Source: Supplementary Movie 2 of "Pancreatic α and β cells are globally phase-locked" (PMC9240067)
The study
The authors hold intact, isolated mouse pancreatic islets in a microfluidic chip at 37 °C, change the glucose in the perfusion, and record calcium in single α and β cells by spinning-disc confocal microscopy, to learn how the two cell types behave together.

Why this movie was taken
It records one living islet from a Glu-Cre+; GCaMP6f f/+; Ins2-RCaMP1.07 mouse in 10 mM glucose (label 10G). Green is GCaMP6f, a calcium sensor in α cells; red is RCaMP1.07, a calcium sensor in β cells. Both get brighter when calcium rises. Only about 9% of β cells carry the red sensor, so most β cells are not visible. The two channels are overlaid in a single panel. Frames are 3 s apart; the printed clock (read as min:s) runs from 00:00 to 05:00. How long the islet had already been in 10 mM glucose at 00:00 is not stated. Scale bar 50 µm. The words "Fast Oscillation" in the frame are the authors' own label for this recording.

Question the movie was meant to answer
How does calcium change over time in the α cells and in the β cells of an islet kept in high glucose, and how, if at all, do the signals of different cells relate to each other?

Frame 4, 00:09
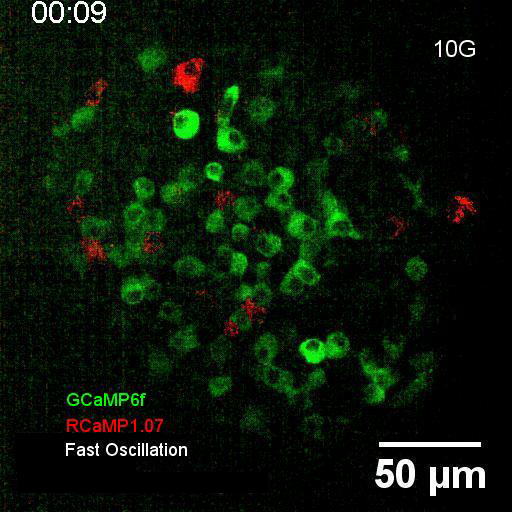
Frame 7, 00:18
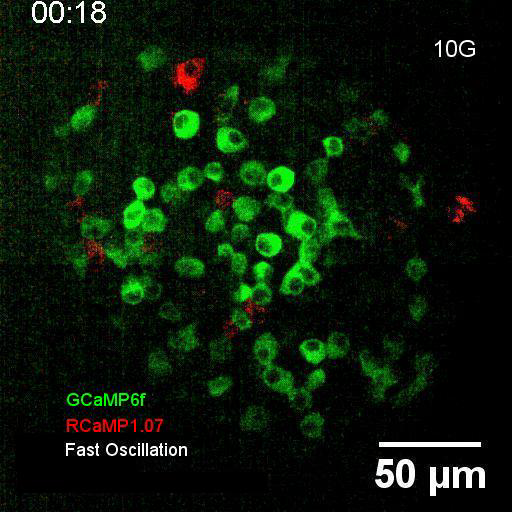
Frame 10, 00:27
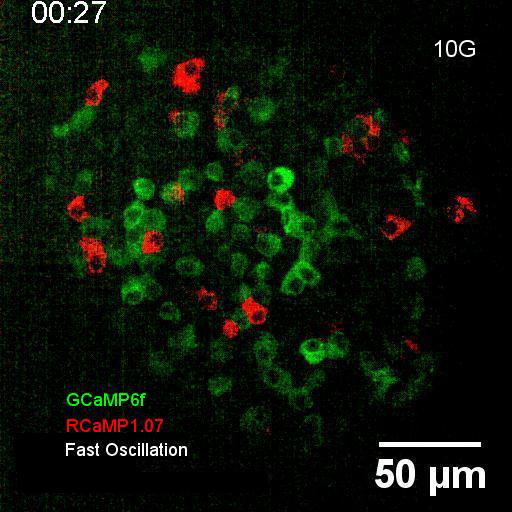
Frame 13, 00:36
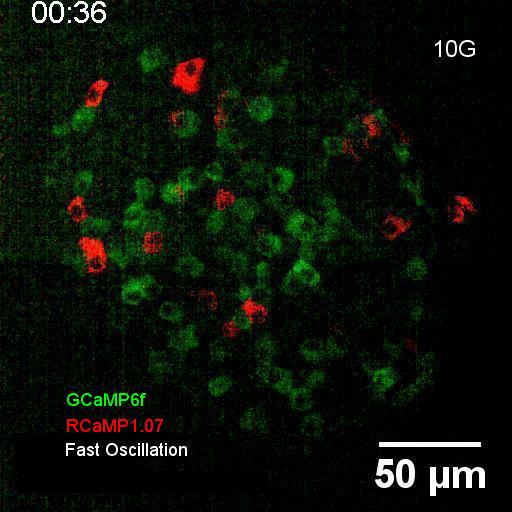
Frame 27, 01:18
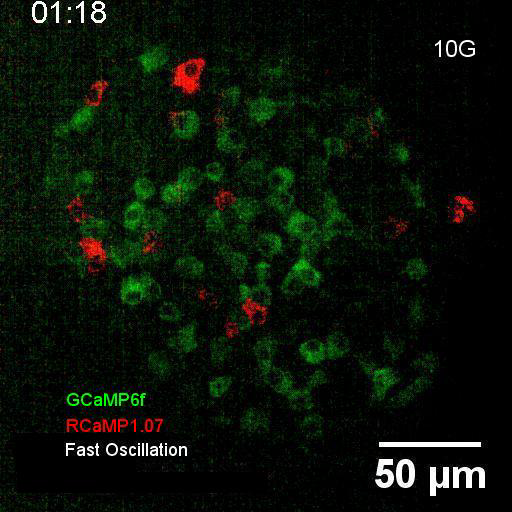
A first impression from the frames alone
The leading α cell appears to fire twice per β cycle, which suggests a 2:1 lock. Seen: this cell is bright as β calcium drains (00:06, 00:42, 02:42, 03:15, 03:51). It, its partner or both brighten again near the β upstroke (00:24, 03:00, 04:15, weaker at 04:51). Early events at 00:06, 00:24 and 00:42 are 18 s apart, half the 36 s β interval. Inference: one event leads the α population and the other comes when most α cells are falling silent. The cell may have a faster intrinsic oscillator held at 2:1 by the islet rhythm, or may receive brief excitation at the β upstroke and then be released from inhibition early. Either would make it more than an early member of the common burst.

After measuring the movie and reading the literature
Three alpha cells also pulse as beta cells fire
Three of about 60 glucagon cells in one mouse islet give, besides the usual calcium burst, a brief second pulse at nearly every moment the insulin cells switch on, but what causes it is untested.

What cannot be tested comes first: these movies cannot show what causes the second pulse. There is no drug, no staining of the cells, and only 3 s sampling.

In this islet at 10 mM glucose, α cells fire one burst per cycle after the β cells go quiet. The first reader thought the leading cell of a lower pair fires twice per β cycle and suspected a 2:1 lock. Two events are there, but mainly in the other cell. The outer partner B has a second peak at the β upstroke in 8 of 8 cycles, against 0 of 25 decay frames and 0 of 23 silent frames. The leading cell A steps in 3 of 8. Of 60 green areas, three step in 7-8 of 8 cycles, four in 3-5, and 41 never. There is no excess over the population as a whole, so the claim covers three cells, not α cells in general.

In B the second pulse fills the same ring as the first burst and is not spill or saturation. It keeps to the β half-rise (0.6 ± 1.0 s) while its lag from B's own first burst varies from 15 to 24 s. The next burst follows 18 s after it in 7 of 7 cycles, close to the paper's fixed ~20 s β-to-α delay. B is dark again while β calcium is still high. This speaks for two β-timed events and against an independent half-period clock, though eight cycles cannot fully exclude a tightly entrained one.

My preferred cause, brief excitation at β depolarisation cut short by β/δ inhibition, is inference. Inhibition through δ cells is published; the excitation is not shown. The main rival is dual identity: about 4% of Glu-Cre cells stain for insulin, which predicts about three cells, the number found.

I asked whether these are the paper's 'excited α cells'. The four strongest first responders include B, A and (135,243), but without A and B the test gives p = 0.052, the graded correlation is not significant, and (287,212) ranks 59 of 60. The link is only a lead.

Repetition is limited. The pulses are present later in the same islet, mostly absent before this excerpt, seen in 1 of 40 cells of the mixed islet, and essentially absent in the slow islet. Fig. 3e plots three green cells rising with the β cells, uncommented, and B is not among them. Figs 2 and 4 describe one α peak per cycle; the 2:1 state is only in the model. I found no paper describing the repeated pulse, after a limited search. Faster imaging, staining and somatostatin-receptor block are needed.

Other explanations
1. Dual-identity cell (glucagon cell with insulin expression, or a δ-like coupled cell), about 0.25. For: 4.1% of Glu-Cre cells are insulin positive, about 3 of 71, equal to the 3 cells found. Against: B goes dark while β calcium is high, and also fires in every α burst. Needs staining; not excluded.
2. Faster intrinsic oscillator at 2:1 (first reader's first option), about 0.08. For: isolated α cells average 43 s; the model has a 2:1 region. Against: the second pulse keeps to β onset (SD 1.0 s) while its lag from the first varies 15-24 s. But a tightly entrained oscillator seen for 8 cycles at 3 s could look similar.
3. Overlap of a β-phase green cell with a normal α cell, about 0.08. Against: same ring and nucleus in both events for B, and early shut-off. Not checked this way for the other two cells.
4. α cells trigger the β upstroke, about 0.05. For: occasional one-frame lead. Against: B's mean lag is +0.6 s, below resolution.
5. Artefact or noise, about 0.04. Against for B: checks. Weaker for (287,212), which has 3/25 null steps and sits among touching cells.

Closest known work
PMC9240067 (source, opened) is nearest. Same: β-locked α burst; excited α cells in the first minutes; Fig. 3e plots three green cells at β onset. New: single-cell traces showing that 3 of 60 areas pulse at β onset in 7-8 of 8 cycles in addition to the α burst, and that B's pulse keeps β timing.
PMC5767697 (opened, by keyword). Same: β depolarisation suppresses α cells through coupled δ cells and somatostatin, which would fit the shut-off. Differs: no onset excitation in the passages returned.
PMC13423930 (opened, by keyword). δ cells synchronise with β cells under glucose; no α double pulse in the passages returned.
PMC6697679, PMC3471958, PMC9007585: search openings only, not opened.

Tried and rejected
Inner cell A as main double-firer: 3 of 8 steps against 8 of 8 for B. Frames 15 (00:42) and 66 (03:15) are ordinary early burst onsets, so 00:06/00:24/00:42 is burst, β-onset event, next burst. Half-period clock: disfavoured by interval statistics. A general α-population pulse at β onset: no excess. A firm link to excited α cells: does not survive removal of A and B, nor the graded test. Spill, saturation, red bleed-through. Distance to labelled β cells: no relation. First Movie 1 alignment was blurred by 6 s sampling, then calibrated. A check failed. In a check the line labelled 'green in red ROI' prints the red step, so it was not used.

